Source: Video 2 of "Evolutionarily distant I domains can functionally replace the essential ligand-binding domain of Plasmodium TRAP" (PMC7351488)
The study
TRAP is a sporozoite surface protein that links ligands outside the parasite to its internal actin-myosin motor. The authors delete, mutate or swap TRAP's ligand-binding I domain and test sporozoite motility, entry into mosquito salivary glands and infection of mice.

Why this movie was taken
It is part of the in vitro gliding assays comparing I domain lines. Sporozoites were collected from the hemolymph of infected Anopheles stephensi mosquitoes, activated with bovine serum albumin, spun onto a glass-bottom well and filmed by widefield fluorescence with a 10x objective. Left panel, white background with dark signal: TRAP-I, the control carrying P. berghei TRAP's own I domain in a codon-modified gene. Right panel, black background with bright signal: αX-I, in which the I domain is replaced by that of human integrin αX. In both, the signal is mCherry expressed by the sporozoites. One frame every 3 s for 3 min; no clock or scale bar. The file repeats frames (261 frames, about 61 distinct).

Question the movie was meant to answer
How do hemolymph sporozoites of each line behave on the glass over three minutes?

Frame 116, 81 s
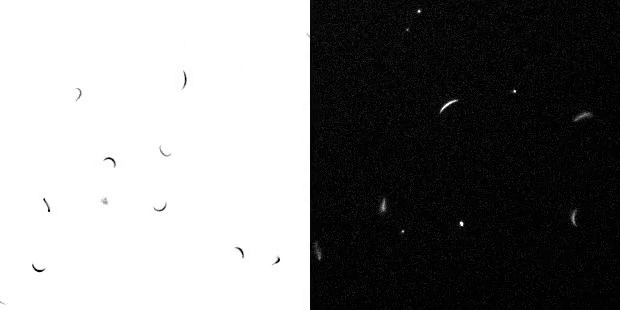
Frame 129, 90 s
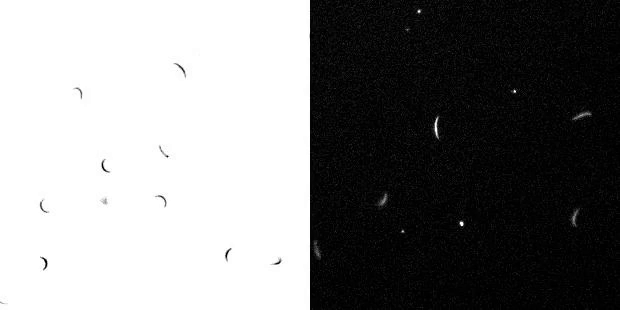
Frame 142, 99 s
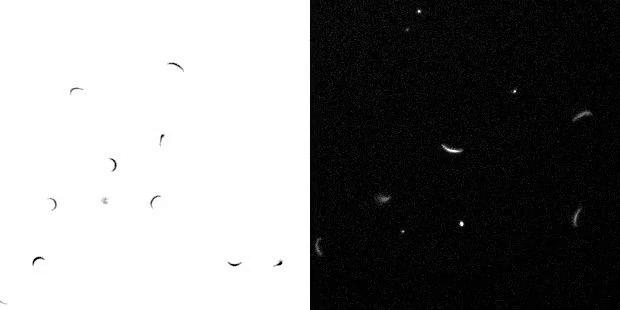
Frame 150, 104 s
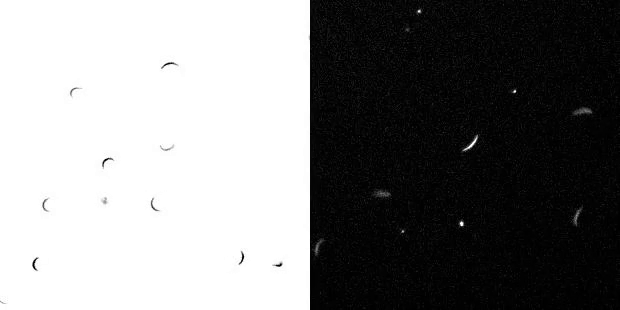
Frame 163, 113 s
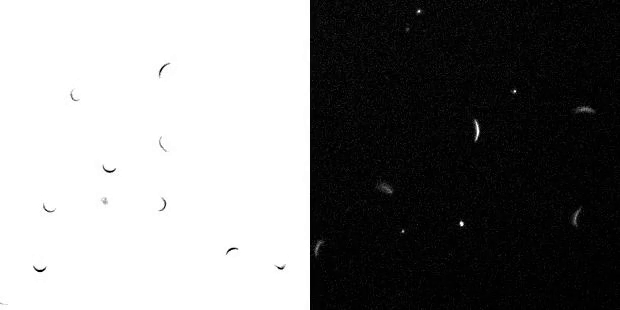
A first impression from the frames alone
A seventh TRAP-I glider, hidden because it glides in slow bursts. Seen: from about 81 to 139 s this cell's crescent passes in order through the right, top, left and bottom of one small circle. That is roughly three quarters of a counterclockwise turn around a nearly fixed centre, with a pause at about 113-128 s. The notes scored each piece separately as 'swings, then stops'. A loosely held cell should reverse, but this sequence shows no clear reversal and has the gliders' handedness and a curve-following path. It ends when the cell straightens at about 141 s. Inference: adhesion turnover and motor work, but release is slow and the contact fails by rolling. Together with the left-edge cell this makes two part-time gliders, so a yes/no gliding score would misplace them.

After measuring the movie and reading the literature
Sporozoite glides part of one circle, haltingly
One malaria sporozoite that mostly waves about on one attached end also advanced in a few short bursts around about four-fifths of a small circle, of which about half a turn looks like true forward gliding, so it falls short of the full circle the authors require to call a cell a glider.

Sporozoites are crescents, and on glass a healthy one glides along its own curve, so its tail passes where its head has been. A waving one is held at one end and swings. The question is which of these one faint control (TRAP-I) cell was doing between 81 and 139 s.

What speaks against gliding comes first. Two of the eight moves in that window are swings about or near one end: the first, where the tail moves 6 px and the head 1, and the last, where the head moves 9 px and the tail 1. By a strict path-following test only three of eight moves pass, against essentially all moves of five continuous gliders and 7 of 34 in a waving cell. The window was chosen after the fact.

Still, the sequence is no accident of stills. The crescent lies at the right, top, left and bottom of a small ring, turning about 290 degrees with rests. All eight moves are counterclockwise, as in the continuous gliders; the waving cell splits 17 to 17, and this same cell before 57 s gives 2 of 8. Forward path error is below backward error in eight of eight. In six moves, about 186 degrees in all, turning about the centre of curvature fits best, though that test alone also favours many waving moves. The tail reaches positions the head held 18-30 s earlier. Debris shows no drift.

The best reading is a mostly waving cell that engaged the glass, advanced haltingly by a mixture of gliding and pivoting, about half a turn of it gliding, and ended held by one end again. Motor work, adhesion turnover, slow release and failure by rolling are all untested here, since no adhesion or motor is imaged.

It is not a seventh glider by the paper's rule of one full circle in three minutes, which places cells 'moving less than one circle' among the unproductive. The left-edge cell covers about 400 degrees at 90-120 s, with seven of eight strict moves, and would count. Two cells on either side of a threshold show that a yes/no score can hide a continuum; they say nothing about the 24% in Figure 4A.

The behaviour is known. Hemolymph sporozoites mostly wave, and motile ones have been split by completion of a circle. Slow adhesion build-up then fast movement is the described cycle, and the source mentions stick-and-slip gliding. What is left is a corrected score for one cell, with little new biology and no second gliding movie to repeat it.

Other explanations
1) Alternating front and rear pivots that walk the crescent round, with little sliding. For: 2 of 8 moves are pivots, only 3 of 8 are strict path-following, the centre shifts, frames are 3 s apart. Against: at 105-108 s the tips move equally with error 0.3-0.5 px, and end-pivot models fit those steps worse (1.65-3.45 px against 0.43-0.58). About 15%.
2) Pure waving that happened to turn one way. For: waving before and after; the centre model also wins 21 of 34 moves in a waver; window chosen after the fact. Against: 8 of 8 counterclockwise (chance about 0.004 for even odds, before allowing for choice of window) and forward error below backward in 8 of 8. About 8%.
3) Patch gliding: no backward path in 81-138 s. Under 2%.
4) Drift, flow or repeated frames: debris fixed, distinct frames only. Under 1%.

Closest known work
Nearest: PMC9146008 (opened at passages): P. berghei hemolymph sporozoites mostly wave, and motile ones are subclassified by whether they complete a full circle. Same: the sub-circle motile class in hemolymph cells. Different: MAEBL study; no switching within one cell in what I read.
PMC12583564 (opened at passages): adhesion cycles are slow site development then fast movement; waving is one-end attachment. Same: burst-like advance. Different: salivary gland cells, CSP mutants, sites imaged.
PMC3406075 (opened at passages): TRAP cleavage mutants look stuck, wave, or move one third of a circle and return. Same: failed partial circles. Different: mutant, and it returns.
PMC8557484 (opened): nothing useful. Munter 2009 and Hegge 2010 were met only as citations.
Left as new: at most the frame-by-frame waving, partial glide, one-end holding sequence in one cell.

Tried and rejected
Circle-fit angle alone: unreliable when the cell is straight or tilted (180-deg jumps). Fitted-centre step: separates poorly. Rotation-centre model alone: not specific, since it also wins 21 of 34 moves in a waver. Strict path test: validated on 5 continuous TRAP-I gliders and the alphaX-I centre glider (59 of 59), with the other three alphaX-I cells at 2 of 15, 2 of 21 and 3 of 17; the target passes only 3 of 8. Scoring 0-57 s as gliding was rejected (strict 1 of 8, counterclockwise 2 of 8).

